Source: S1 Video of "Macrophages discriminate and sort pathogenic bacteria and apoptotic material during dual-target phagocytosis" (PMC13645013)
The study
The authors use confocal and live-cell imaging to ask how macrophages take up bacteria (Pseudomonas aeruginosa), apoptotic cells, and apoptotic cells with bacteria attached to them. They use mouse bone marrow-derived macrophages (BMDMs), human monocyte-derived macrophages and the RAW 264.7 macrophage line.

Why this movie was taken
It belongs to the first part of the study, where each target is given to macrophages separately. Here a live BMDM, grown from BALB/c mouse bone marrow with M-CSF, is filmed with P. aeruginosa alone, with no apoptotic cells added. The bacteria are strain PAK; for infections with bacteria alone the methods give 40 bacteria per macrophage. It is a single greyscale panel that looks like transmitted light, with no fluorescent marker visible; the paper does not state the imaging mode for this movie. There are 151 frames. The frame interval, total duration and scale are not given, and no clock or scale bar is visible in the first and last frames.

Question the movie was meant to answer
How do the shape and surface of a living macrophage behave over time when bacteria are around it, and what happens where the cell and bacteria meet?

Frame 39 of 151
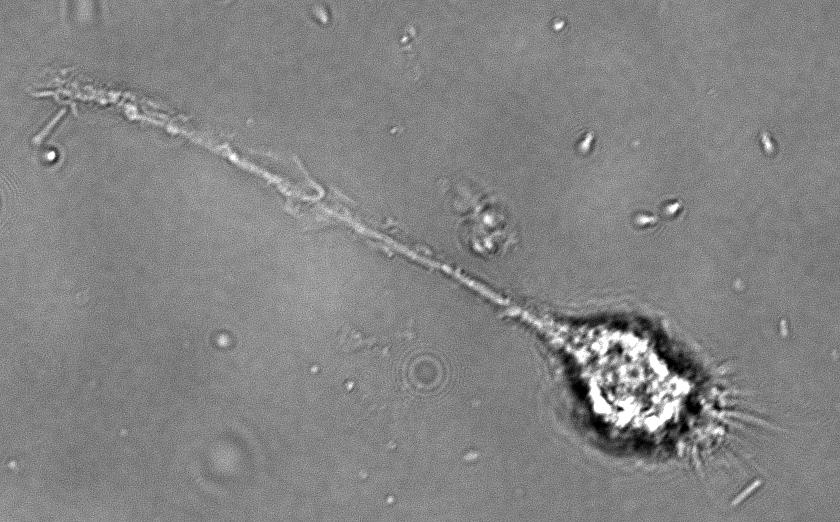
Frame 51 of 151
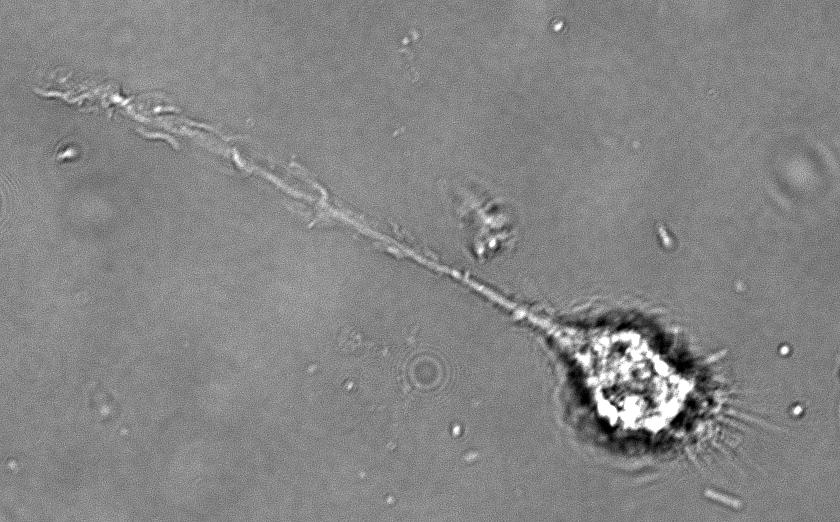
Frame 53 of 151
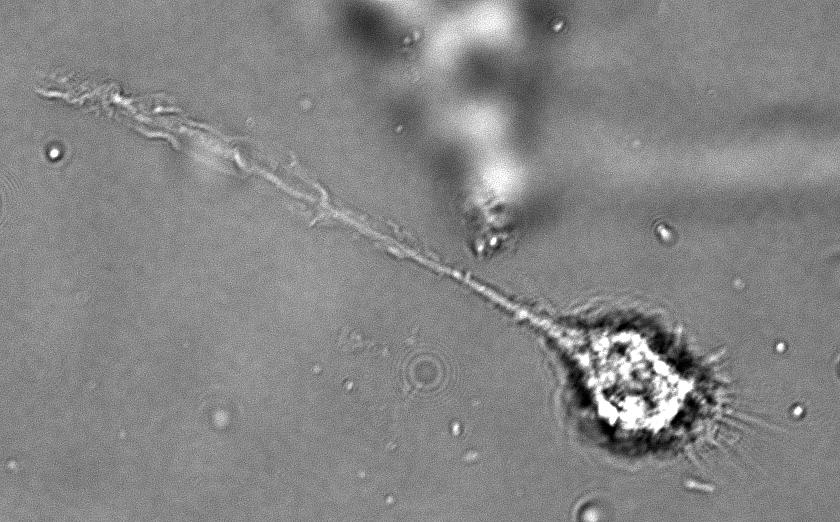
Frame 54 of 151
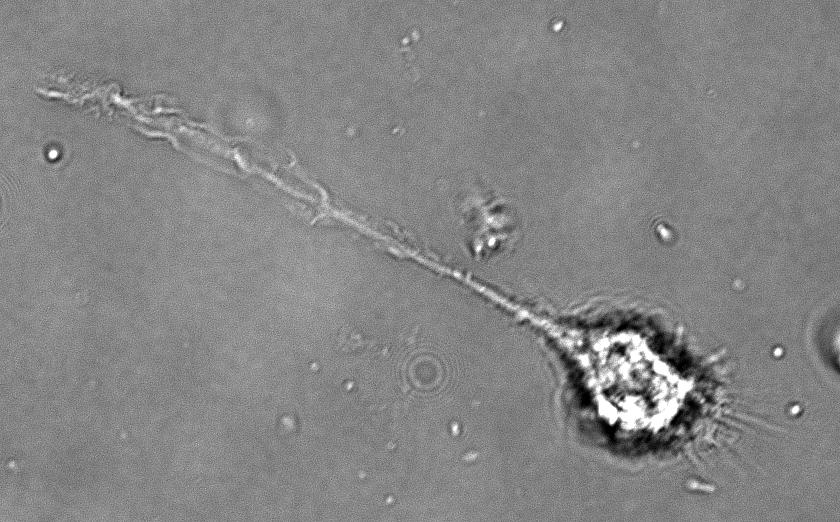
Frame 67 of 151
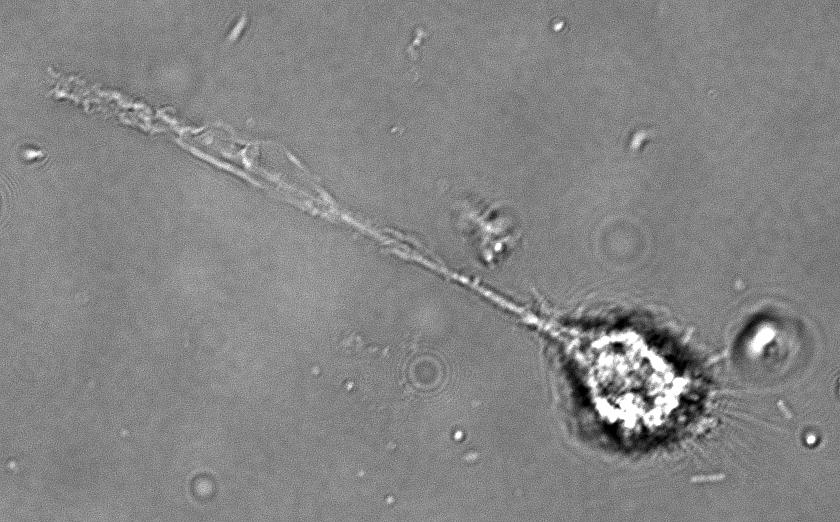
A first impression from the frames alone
A flat bacterium makes a net stepwise approach to the spiked pole and vanishes at the edge. The notes treat the rod below the spikes in separate episodes. Read in order, the sheets suggest one bacterium. It lies or tilts beyond the spikes at 39-48, swings closer at 51-52, then stays almost flat through 86. It turns and moves in at 91-103 and lies against the margin at 108-121. A tilted bacterium slightly farther out in frames 1-36 may be the same one. The region it crosses carries long spikes. Inference: it may be walking by type IV pili, or be drawn in along spikes as the margin contracts. If it stays linked to the spikes, this is the best candidate for slow capture. It disappears in one frame without visible sinking, so uptake beneath the dense body and detachment both remain open.

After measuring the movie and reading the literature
One bacterium hops, rests, then glides to macrophage
One bacterium on the dish came near the spiked end of a macrophage in three sudden hops, lay almost still by the spikes, then glided smoothly to the cell edge and disappeared from view in one frame; whether the cell pulled it or it crawled is not settled.

How does a bacterium stuck to the dish reach a macrophage: does it crawl, or does the cell pull it? This movie holds one bacterium that makes the journey, and it does not settle the question.

What is seen is solid for one event. The stage is stable. A rod is detected in every frame from 1 to 121, with constant flat length and no second candidate nearby. It moves 107 px, from 176 to 71 px from the cell centre. "Stepwise" describes only the first part: three sudden inward hops up to frame 52. It then lies almost still from 53 to 87, and finally glides smoothly for 25 frames at 1.33 px per frame, 21 of 25 steps inward, stopping at the margin.

The hops look ordinary. Jumps this large are as common among 28 bacteria far from the cell, which show no inward bias (16 of 28 inward). The glide is the unusual part: none of 16 comparator tracks with a testable window goes as far without a jump, though 22 of 38 could not be tested. The cell margin there hardly moves, so shrinkage of the cell does not explain it.

The pulling explanation needs spikes moving with the rod. Features in the spikes do flow inward, at rates up to 1.2-1.5 px per frame earlier in the movie, and averaged images show spikes reaching the rod. But the decisive test came out against a simple match. With the rod masked, neighbouring spikes during the glide mostly flow at 0.5-0.8 px per frame, about half the rod's speed, and at the rod's own angles no flow can be detected. During the rest phase no inward flow is detected at the rod's radius either, so I cannot say that it was first uncoupled and then engaged. Retraction of a single spike, faster than its neighbours, remains possible (about 45%); so does crawling by type IV pili (about 42%).

At frame 122 the rod is gone with no change of the margin and no rod visible inside, so detachment is likelier than uptake.

The paper uses the movie only for ruffling along the long extension; Fig 2 itself could not be opened. Retracting filopodia capture Shigella, while macrophage filopodia were reported to hold but not move surface-bound E. coli. At most this is a new case of a known kind. An actin label, z-stacks, outside-only staining and pilus-deficient bacteria would decide.

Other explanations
1. Type IV pili or other bacterial crawling for the whole path, about 42%. For: hops are at base rate; tilt changes; the rod outruns neighbouring spike flow; one far track covers 79 px in 30 frames with jumps included. Against: no comparator glides as smoothly and far (0 of 16), though only 16 of 38 were testable. Pili gripping the cell would be a mixed case. No pilus mutant or label exists to test this.
2. Passive draw by margin contraction, about 5%.
3. Identity swap, about 5%.
4. Drift or splicing, below 1%; other causes, such as fluid flow, about 2%.
End of the event: detachment about 60%, uptake about 35%. Loss is complete in one frame with no cup, margin response or rod in the body; 28 of 38 comparator tracks also end before frame 149, some by linking failure. A flip beneath the dense body is not excluded.

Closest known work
Nearest opened: PMC3791455 (passages), hook-and-shovel. Same: macrophage filopodia contacting surface-bound bacteria, live transmitted light. Differs: they saw no inward movement of sessile E. coli by filopodia and needed a lamellipodium; here a surface-associated P. aeruginosa moves inward, but the motor is unknown. What is left as new is only this single trajectory: hops, rest, smooth glide.
PMC5398735 (passages): Shigella captured by epithelial filopodia that retract (citing Romero 2011). Same outcome if the cell pulled; differs in cell and bacterium.
PMC1913848 (Kress 2007; could not be opened; cited within): filopodia pull targets to the macrophage.
PMC4558532 (passages): P. aeruginosa and macrophage protrusions; no tracked capture in the passages seen.
PMC5385500 (abstract opening only): pili-driven P. aeruginosa surface motion, the rival motor.

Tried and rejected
Speed match between rod and spikes: rejected after masking the rod. 'Spikes stream past the resting rod': not supported at its radius. The isolated outward best fits there at 50 and 54 degrees (+3.0, at the edge of the search range) lie in the masked zone and probably reflect the mask or rod edge. Stage drift, identity swap, general inward bias, margin contraction. Structure-tensor speeds were biased by static fringes, so shift-and-sum was used. Internalised rod after 121: none seen, but the body could hide one. Entries at this position after frame 121 are margin fringe.

